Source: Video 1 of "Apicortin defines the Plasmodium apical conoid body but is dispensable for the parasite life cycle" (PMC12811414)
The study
The authors examine where Apicortin, a protein with predicted microtubule-binding domains, is located in this rodent malaria parasite, and delete its gene to test its function through the life cycle, including the stages in the mosquito. One of these is the ookinete, the elongated, "banana-shaped" invasive stage that crosses the mosquito gut wall.

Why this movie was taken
It is the control for the ookinete motility assay. The parasites are WT-GFP, the parental line with the apicortin gene intact. Ookinete cultures grown for 24 h were mixed with an equal volume of Matrigel, sealed under a coverslip and left to set at 20°C for 30 min. A field containing an ookinete was then filmed with a 63x objective. Single panel, differential interference contrast (greyscale); no fluorescence is shown. The methods give one frame every 5 s for 100 cycles, but this file has 60 frames and no printed clock, so its exact timing is unsure. The scale bar has no stated length. The other objects in the field are not identified by the paper.

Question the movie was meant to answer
How does a control ookinete behave over time in the gel, in position, shape and orientation?

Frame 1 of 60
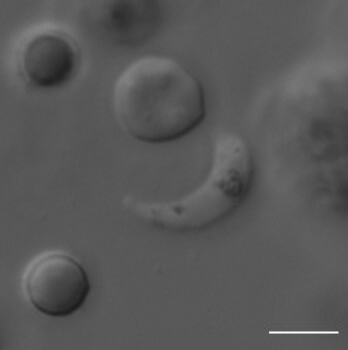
The subject is a *Plasmodium berghei* ookinete, the motile stage that develops from the zygote and must cross the mosquito midgut wall. In other work, ookinetes glide without cilia or crawling protrusions. Micronemes secrete adhesins such as CTRP at the apical end, and an actin-myosin motor anchored to the inner membrane complex drives them rearward, pushing the cell forward. Subpellicular microtubules fanning from the apical ring help give the cell its curved, polarised shape, so a predicted microtubule-binding protein such as Apicortin could plausibly affect shape or gliding. This control, with apicortin intact, sets the baseline in Matrigel, a three-dimensional matrix that gives the parasite something to grip and push through.

The ookinete already has the mature form: a smooth, strongly bowed crescent, with one broad end and one tapering to a small tip, and no round zygote body remaining. The dark granules, clustered in the broader half with another toward the narrow end, are probably haemozoin, pigment inherited from the blood-stage parent. Shape alone does not settle which end leads; the direction of travel should. The neighbouring discoid and round cells are probably red blood cells or unconverted sexual stages, and can serve as landmarks. A single frame cannot show whether the parasite is gliding.

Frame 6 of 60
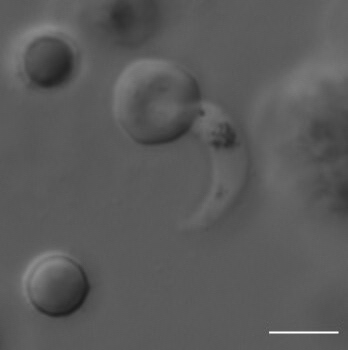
The ookinete glides with its broad end leading, so that end is functionally apical and the narrow tip trails. It starts slowly, then nearly triples its speed. Each of the first four steps carries the pigment cluster about 4–5% of a body length; the last carries it about 12%, and the leading and rear granules jump with it. The whole cell has therefore switched to faster gliding, probably because adhesins gripped better or the actomyosin motor engaged more fully.

In all it advances by roughly a quarter of its body length along its own curve, turning about 55° toward its concave side. The tail follows the path of the body while the more distant cells stay nearly fixed, which argues against drift. The granule spacing barely changes along the rear, as expected of a stiff cortex setting the curved path. The pigment shifts within the outline, possibly because the cell is rolling about its long axis.

The apical end meets the neighbouring disc-shaped cell just before the fast step and overlaps its edge during it, which suggests passage over or under it. Contact has clearly not stalled the parasite; whether it triggers the faster gliding cannot be told from one encounter. That cell shifts slightly and its central dimple becomes clearer, supporting a red blood cell that is being pushed or tilted; entry is not shown.

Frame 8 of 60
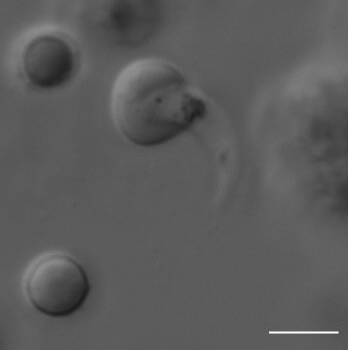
The ookinete keeps gliding and now presses the front part of its body along or into the soft neighbouring cell, probably a red blood cell. The leading granule moves from that cell's edge to near its centre in two roughly equal steps, while the pigment cluster reaches the margin and the tail follows. Contact has not obviously slowed the motor, so apical adhesion and actomyosin traction are probably still outpacing the resistance.

The red cell mostly deforms instead of being carried along: its far side barely shifts, its dimple gives way to folds flanking the parasite, and the contact side draws into a blunt taper. A flexible membrane bending around a stiff parasite cortex would look like this. Ookinetes lack the rhoptries merozoites use to enter red cells, so indentation from above or below is likelier than invasion, though this view cannot exclude penetration.

The rear looks less hooked and fainter, suggesting the crescent is rolling or tilting out of focus as it turns, possibly on a corkscrew path, rather than truly straightening.

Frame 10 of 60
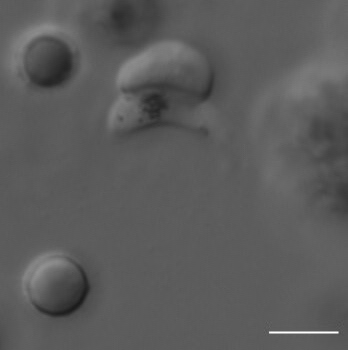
The ookinete gets past the red cell without stopping: its broad apical end now emerges beyond it, and both leading granule and pigment cluster keep advancing in nearly equal steps. The motor therefore shows no clear stall before the cell is displaced and no surge afterward.

The probable red cell behaves differently. It first stays in place, bulging on both flanks of the parasite, then abruptly shifts to the ookinete's convex side and somewhat rearward, becoming a bean whose hollow edge fits the parasite's back. A flexible cell held across a stiff, bowed body would probably slip off this way once the curve swept beneath or above it; rearward-moving adhesins may also have dragged it. It keeps its contrast and a continuous edge, with no visible lysis, which makes penetration less likely than before.

The front continues to turn toward the concave side while the tail fades out of focus, consistent with a curved path through the gel's depth.

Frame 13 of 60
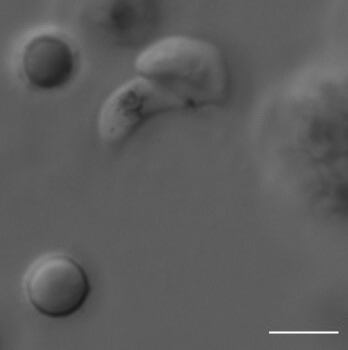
The ookinete keeps turning toward its concave side, but its forward travel drops sharply. The first step of the pigment cluster is only about half as long as those made while crossing the red cell, and the next two are about half as long again. The leading granule barely advances after the first step, while the rear granule still swings up along the arc. This is a slowdown, not a stall. Front adhesions may be holding while the rear comes round, or the apical end may be angling into the gel's depth, which would hide part of its advance. The red cell lying along the parasite's back and tail could also be adding drag. The rear granule sharpens, so the back of the cell is probably rising or rolling into focus.

The probable red cell slides rearward along the parasite's convex back and drapes over its tail, moving opposite to the parasite relative to the stationary neighbours. Passive dragging would carry it forward, so rearward-moving surface adhesins may be transporting it, although the swinging tail could also be pushing it. Its outline remains continuous, again favouring displacement over entry.

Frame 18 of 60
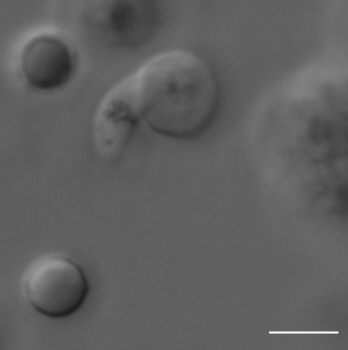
The ookinete stays slow and is now pivoting somewhat more than travelling. Over five frames its leading granule and pigment cluster each advance only about a tenth of a body length, while the line from rear granule to pigment turns about 25°, more than that distance gives during fast gliding. The front turns further toward the concave side and the rear granule swings the other way. The spacing between granules barely changes, so the body is probably rotating as a fairly rigid unit. The motor is still working, but probably with less net traction.

The probable red cell springs from a folded bean back to an almost circular disc within the first three frames, then slips abruptly across the parasite's rear toward its concave side in the last step, by about a sixth of its own width. The parasite does not jump with it. Fast, smooth recovery fits elastic recoil of an intact membrane skeleton as bending eases, and the sudden slip suggests that a contact with the parasite's back or the gel let go. The rear granule shows through the disc, so the tail probably lies above or below it, though one view cannot exclude the tail being inside. The red cell gains little distance from the pigment cluster, so this interval adds no support for continued rearward adhesin transport.

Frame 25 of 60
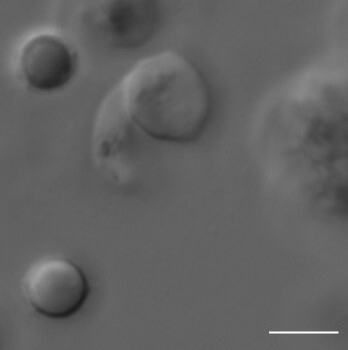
The ookinete gathers speed gradually but stays in its slow phase. The pigment cluster's step roughly doubles from start to end, with no sudden change, and even the last is well under half the pace of the first crossing; in seven frames it covers about a fifth of a body length. The leading and rear granules speed up in parallel, so the whole cell is moving faster together, and this is not just a tilted front levelling. It has also stopped pivoting: about 35° of turn for this distance is the same curvature as in fast gliding. Traction is probably recovering slowly, perhaps as adhesions engage or as drag from the red cell on the rear eases.

The pigment cluster regroups near the convex edge while its distance from the leading granule barely changes, which suggests rolling about the long axis without stretching. The front curls further toward the concave side and blurs, so it is probably tilting slightly out of focus.

The probable red cell shifts only a fraction as far as the rear granule passing across it, and becomes slightly angular. The tail is therefore probably sliding over or under it with some drag, and the red cell's continuous outline still shows no lysis.

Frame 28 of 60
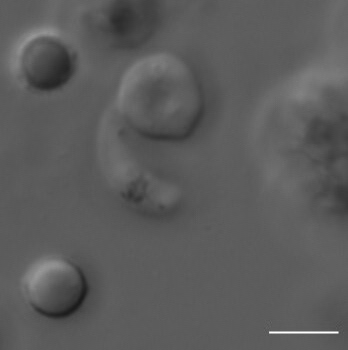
The ookinete is back in fast forward gliding, and its body is drawing out from across the red cell. The pigment cluster travels roughly a third of a body length, in steps that grow each frame. Because this well-focused cluster and the rear of the cell both advance, the speed-up is mostly real traction, probably from re-engaged adhesins, rather than just an apical end levelling in depth.

The apical end swings about 40° further toward the concave side. The leading granule fades, then reappears sharply at nearly the same distance from the pigment, so the front is probably rolling or rising into focus while the cortex keeps its length. Travel along the body's own bend fits a stiff crescent setting a circular or helical path.

What is probably the rear granule now emerges past the red cell's edge. That cell shifts only slightly, and its folds give way to a central dimple within an unbroken outline, strengthening the case for passage over or under it.

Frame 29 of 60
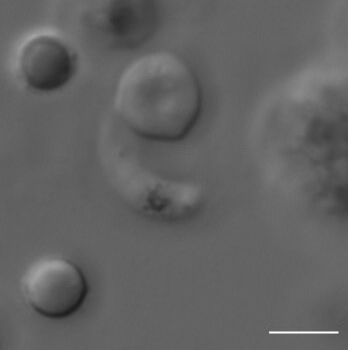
The ookinete keeps gliding fast, and the movement is now almost purely circular. The rear granule, pigment cluster and leading granule each advance by similar amounts, roughly an eighth of the body length in this single step, along the cell's own arc. Their spacing hardly changes, and their paths fit a turn of about 20–25° around a point on the concave side. The whole body is therefore moving as one stiff crescent, with the cortex probably setting the turning radius while actomyosin-driven adhesins supply the thrust. In other work, ookinetes lacking the alveolin IMC1h lose rigidity, crescent shape and curved gliding even though their microtubules look normal (PMC3402405), so the cortical network probably contributes as well as the microtubules.

The pigment gathers into a compact ring and the leading granule blurs again, so slight rolling or tilting probably accompanies the turn. In the related P. yoelii, ookinete pigment surrounds crystalloid bodies (PMC6291999), so the clear centre of the ring may be one of these, seen from a new angle.

The rear granule moves well clear of the probable red cell, which confirms that the parasite is pulling out. The red cell shifts only slightly and stays continuous, with a sharper corner. Weak contact with the remaining tail may be straining it, but it offers little visible resistance.

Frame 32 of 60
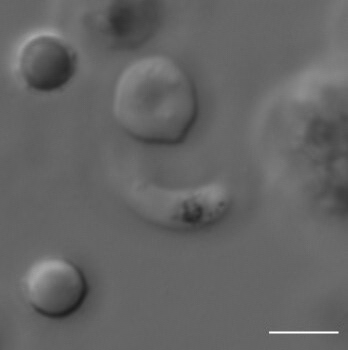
The ookinete continues round its arc but brakes throughout the interval. Its pigment cluster covers roughly a quarter of a body length, in steps that shrink each frame until the last is well under half of the first. Leading and rear granules both slow in that last step with little change in spacing, so the whole stiff crescent is losing speed after a further turn of about 25–30°. This resembles the earlier slowdown, but now the red cell is no longer lying across the main body, so drag from it is a poor explanation here. Motor thrust and adhesion turnover probably fluctuate even in a control parasite.

The leading granule sharpens while the rear fades, so the body is probably tilting or rolling, front into focus and tail out of it.

The probable red cell drifts slightly toward the departing parasite, which may reflect residual drag or gel relaxation. Its sharpened corner lies away from the visible tail, so my earlier suggestion that tail contact strains it is now weaker; a membrane fold or local gel constraint is equally possible.

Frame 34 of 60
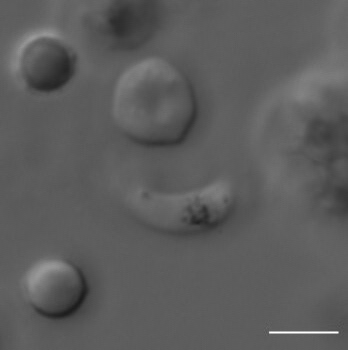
The ookinete keeps gliding along the same arc, only much more slowly, so the braking seen earlier settles into a slow phase rather than a full stop. Its pigment cluster covers only about a twentieth of a body length over two frames, in two nearly equal steps, and the rear granule moves at the same pace. The line joining rear granule and pigment turns about 8° toward the concave side, which is the amount of turn this distance gives during fast gliding. The parasite is therefore not pivoting about a held front, as it may have done after the first crossing. The whole crescent has slowed together, as expected if motor thrust or adhesion turnover falls along the cell while the stiff cortex keeps steering.

The rear granule sharpens and the pigment spreads from a compact clump into looser grains, so the body is probably rolling or tilting again, with its crescent shape largely kept.

The probable red cell shifts slightly and its corner softens, although the parasite's visible body is now clear of it. Slow elastic relaxation, or a small tilt, would explain this, and its outline remains continuous.

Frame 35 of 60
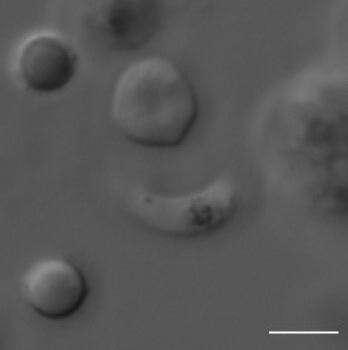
The ookinete is still in its slow phase: the motor keeps working, but the crescent creeps. The pigment cluster and rear granule each move only about 2–3% of a body length in this step, roughly a fifth to a quarter of the fast pace. Both follow the arc forward with a slight shift toward the convex side, and the line between them turns only a few degrees further toward the concave side. Their spacing stays the same, as expected of a stiff cortex. There is no sign yet that traction is recovering.

The leading granule fades from view and the pigment grains regroup into a compact clump. The front is therefore probably rolling or angling out of focus, which could hide a little advance.

The probable red cell stays in place, but its corner sharpens again. My earlier reading of slow elastic relaxation is therefore weakened; a small tilt or focus change explains both better.

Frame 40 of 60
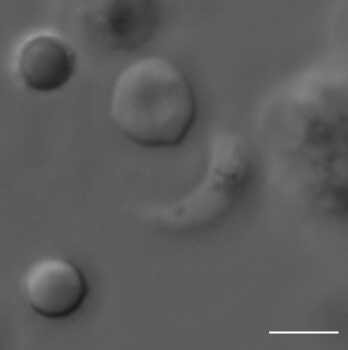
The ookinete breaks out of its slow phase and returns to gliding along its arc. It creeps for the first three steps, then doubles its pace in one step and holds it in the next, so most of its distance falls in the last two. The pigment cluster gains about a quarter of a body length overall and the rear granule about a fifth, speeding up together. The front is therefore not simply levelling in depth: whole-cell traction has recovered, probably as new adhesins engage or a persistent front adhesion releases. This is the third abrupt slow-to-fast switch, and here nothing touches the parasite, so irregular gliding appears to be part of this control parasite's own behaviour.

The line joining pigment and rear granule turns roughly 45° toward the concave side with little change in spacing, again consistent with a stiff cortex steering the path. The apical end now heads up alongside the probable red cell without touching it. The pigment spreads into a few fainter grains and the leading granule stays hidden, so the body is probably rolling or the front leaving focus, although slight general defocus may contribute. The red cell barely moves.

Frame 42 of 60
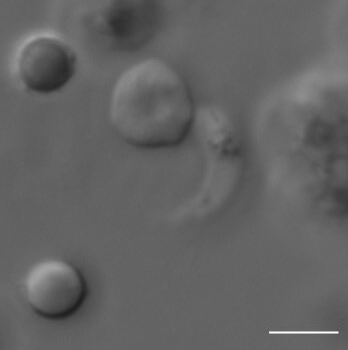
The ookinete keeps gliding at the recovered speed, and its circular path brings the apical end back to the red cell it crossed earlier. The pigment cluster and rear granule each cover about a fifth to a quarter of a body length in two similar steps, so traction along the cell is probably sustained. The line between them turns roughly 35° toward the concave side at nearly constant spacing, again fitting a stiff cortex that holds the crescent's bend while the motor drives it.

The front becomes clearer as the tail blurs, and a small dark streak appears near the apical end, possibly the leading granule returning. The front has probably rolled or risen into focus, continuing the corkscrew motion.

The apical end now reaches the probable red cell's edge. That cell's near side flattens slightly and its far end becomes more peaked, perhaps from early pressure, but similar small changes occurred without visible contact. The parasite has not slowed, and entry is not shown.

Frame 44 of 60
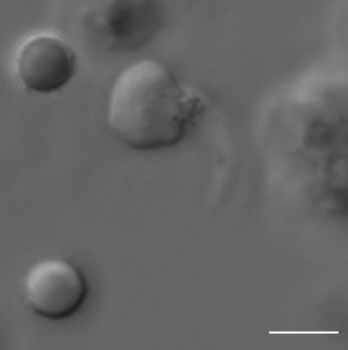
The ookinete drives its apical end across the probable red cell for a second time and speeds up as it does so. Its pigment cluster covers nearly a third of a body length and its rear granule about a quarter in two steps, with the pigment moving about half as fast again as on the approach. The first contact also coincided with faster gliding. Contact may improve grip, or the fast phase may simply arrive at this time. The line between the granules turns about 50° toward the concave side at almost constant spacing, so the stiff crescent appears to hold its curve while actomyosin thrust outpaces the red cell's resistance.

The red cell loses its dimple and flattens along the contact side, while its far side shifts only slightly. This makes pressure from the parasite a firmer explanation than it was at first contact. The front now overlaps the disc, with faint granules showing inside its outline, as in the first crossing. Passage above or below remains likelier than entry, though the hidden tip leaves that open.

The pigment spreads into sharper grains as the tail fades, so the body is probably rolling or tilting again.

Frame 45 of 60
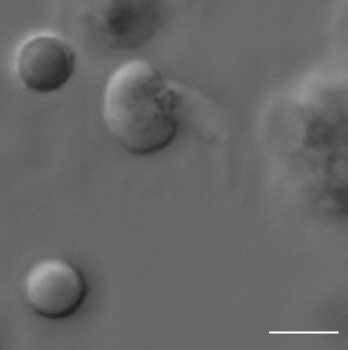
The ookinete keeps driving through its second contact with little loss of speed. The pigment cluster and rear granule each advance about an eighth to a seventh of a body length in this single step, and the line between them turns roughly 20° further toward the concave side with almost no change in spacing. Adhesin traction is therefore probably still outpacing the resistance, while the stiff cortex carries the curve.

The probable red cell now yields more clearly. It narrows along the parasite's path, lengthens across it and folds into a bean, its indentation where the parasite crosses. Its far edge moves forward far less than the pigment, so it is mainly bending, with slight pushing. This repeats the first crossing, as expected of a flexible membrane against a rigid body.

The pigment has reached the indented margin, and faint granules ahead of it lie within the disc. The continuous outline still favours passage above or below, but the apical tip cannot be resolved, so penetration is not excluded.

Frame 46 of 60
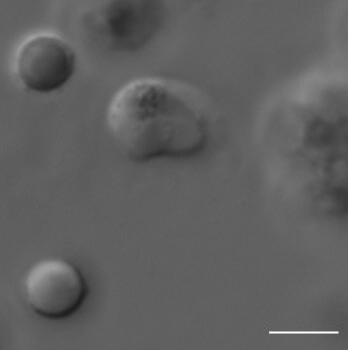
The red cell gives way suddenly as the ookinete drives through. Its lobe on the parasite's convex side disappears, while its opposite margin shifts rearward, against the direction of travel, and bulges into the crescent's hollow. It has probably slipped into the concave side, whereas the first crossing threw it to the convex side. Stored bending released as the stiff body swept past could explain the jump; adhesins moving rearward may also have helped pull it.

The parasite does not surge when this resistance changes. Its pigment advances about an eighth of a body length, slightly less than before, and what is probably the rear granule keeps its spacing while the line between them turns roughly 20° further. Motor speed and cortical curvature therefore seem little affected by the obstacle.

The two outlines now merge, with a notch along the lower margin that could be a red-cell fold or the boundary with the parasite's front. No lysis is evident, but the hidden apical tip leaves penetration unresolved.

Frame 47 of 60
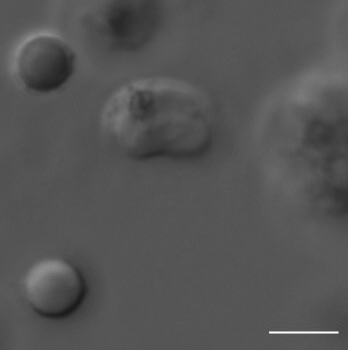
The ookinete slows while it is still working past the red cell. Its pigment cluster advances a bit less than half as far as in the previous step, and the line back to what is probably the rear granule turns only about 10° toward the concave side. Motor-driven gliding continues, but net traction has probably dropped. Part of the travel could also be hidden in depth, because the pigment tightens from scattered grains into a compact clump, which suggests rolling or tilting.

Faint granules now lie ahead of the pigment, near the leading convex edge. They are probably in the parasite's front, which seems to be emerging beyond a fold of the red cell, though the apical tip remains unresolved.

The probable red cell spreads slightly rearward inside the crescent, as expected if it is relaxing after its sudden slip. The notch stays nearly fixed while the pigment moves on, so a red-cell fold now explains it better than the parasite's front. No lysis is visible, and passage above or below still fits best.

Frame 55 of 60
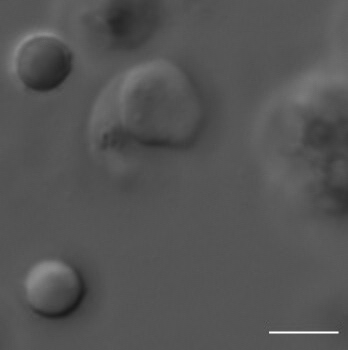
The ookinete pulls its front half clear of the probable red cell, but stays in a slow phase. Its pigment cluster covers roughly a third of a body length over eight frames: the first two steps run at about half the fast pace, then it creeps at about a quarter to a third of it. The last step is a little longer, but no more than earlier steps in this stretch, so recovery is not yet established. What is probably the rear granule follows through the disc at similar spacing, and the line between them turns about 55° toward the concave side before that granule fades. The stiff crescent is therefore still steering the motor's thrust along its arc. As after the first crossing, the slow phase coincides with the red cell lying across the parasite's rear, so drag from it may contribute.

The apical end emerges blurred, so it is probably angled slightly into the gel's depth.

The red cell unfolds mostly within the first four frames: its notch flattens and it becomes a rounded, slightly pointed disc across the parasite's rear. This second elastic recoil, with a continuous outline and no lysis, argues for an intact membrane skeleton. The disc's edge crosses the parasite's body sharply, again favouring passage above or below, although the tail's depth remains unresolved.

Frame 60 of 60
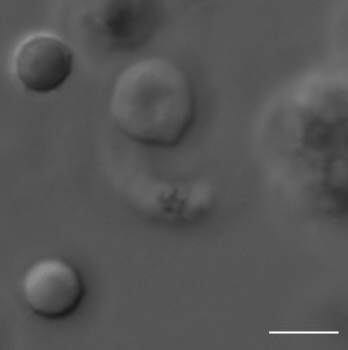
The ookinete switches back to fast gliding and draws most of its body clear of the probable red cell. Its pigment cluster travels more than half a body length: the step about doubles between the first and second, peaks in the third, then shortens modestly. The pigment itself makes this jump, so traction has increased; the apical end also sharpens, supporting the earlier angling in depth. Its heading turns roughly 75° toward the concave side while the crescent stays bowed, again as expected of a stiff cortex guiding actomyosin thrust.

This burst almost repeats the one a lap earlier: the pigment lies within a few per cent of a body length of where it was 30 frames before, moving at nearly the same speed step by step. The loop is therefore nearly closed, with little net advance per turn. Front and rear still pass in and out of focus, so the body rolls or tilts, but meeting the same red cell twice in the same focal neighbourhood argues against much travel along a corkscrew axis.

The red cell regains its dimple and shifts slightly toward the parasite's convex side as the body withdraws. Its continuous outline after two crossings favours displacement over entry.

Over the movie, this control parasite repeatedly loops, alternating fast and slow phases, without lasting visible shape change.

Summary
The *P. berghei* ookinete glides with its broad, presumably apical, end leading. In other work, secreted adhesins are driven rearward by actomyosin, while subpellicular microtubules and an alveolin network stiffen the cortex; loss of the alveolin IMC1h abolishes crescent shape and curved gliding (PMC3402405). Here the bowed body follows its own curve: the pigment's path has a radius of about 0.36 body lengths, matching the bend of the body. It completes about 1.8 loops in 60 frames (about 5 min if the interval is 5 s). It starts slowly (frames 1–5), nearly triples its speed as it meets a probable red cell, and presses across it in frames 6–10 (25–45 s). It then creeps until frame 26 and switches to fast gliding at frame 27 (130 s). It brakes, without visible contact, through frames 30–32 and creeps to frame 38 (185 s). Fast gliding returns at frame 39, and the second crossing begins around frames 42–44 (205–215 s). Another slow phase starts at frame 47 (230 s), and fast gliding resumes at frame 57 (280 s). The red cell folds, slips and regains a disc shape after each crossing, with no visible lysis. Granules and body ends move in and out of focus, suggesting rolling or tilting. The motor and adhesins themselves are not visible.

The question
The movie answers this clearly for one parasite in the imaged plane, but only partly for control behaviour in general. Position: the pigment travels nearly four body lengths but ends only about 0.4 body lengths from its start, because the parasite circles locally. Speed switches, often in a single step, between fast phases (6–10, 27–31, 39–46, 57–60; about 12% of a body length per frame) and slow ones (1–5, 12–26, 32–38, 47–56; mostly 3–5%). Stationary neighbours do not drift faster during fast phases, so skipped frames are an unlikely cause, although the timing is unsure. Shape: it remains a bowed crescent, with the spacing between pigment and rear granule constant to within about 4%; apparent shortening probably reflects focus or overlap. Orientation: it turns always toward its concave side, and in most intervals by about the same angle for a given distance whether fast or slow, except for a modest pivot in frames 13–18. Absolute speed cannot be read without the scale; movement in depth, variation between parasites and Apicortin's role also cannot be determined.

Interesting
1. Slow phases occur both with a red cell across the rear (12–26, 47–56) and without contact (32–38). Depth movement is a poor explanation: keeping the fast pace through frames 12–26 would need about 1.7 body lengths of hidden travel, yet the pigment stays visible. Fluctuating thrust or adhesion turnover is likelier, perhaps with added drag after crossings. The speed changes are fairly certain; the cause is not. Three-dimensional tracking with traction imaging in cell-free gel, at several doses of an actin inhibitor, could separate these explanations.

2. The second loop nearly retraces the first (frames 1 and 40, 27 and 57, 30 and 60), to within a few per cent of a body length. In other work, most wild-type ookinetes in Matrigel follow an advancing left-handed helix with a period of about 1.6 min (PMC4286792); here a lap takes 30–39 frames, about 2.5–3.2 min if the interval is 5 s, with almost no net advance. Fixed curvature in a flat path could do this, but the parasite might also follow a softened track or deposited adhesins. The overlap is clear; guidance is speculative. Beads in the gel, CTRP staining of trails and comparing first with later laps would test it.

3. The red cell recovers after two strong deformations, suggesting passage above or below it rather than entry. Ookinetes lack rhoptries (PMC13646729), which fits. I am moderately confident, because the parasite's tip is often hidden. Confocal stacks with labelled red-cell membrane and a leakage dye would decide. Comparing beads with red cells could show whether surface adhesins transport the cell rearward.

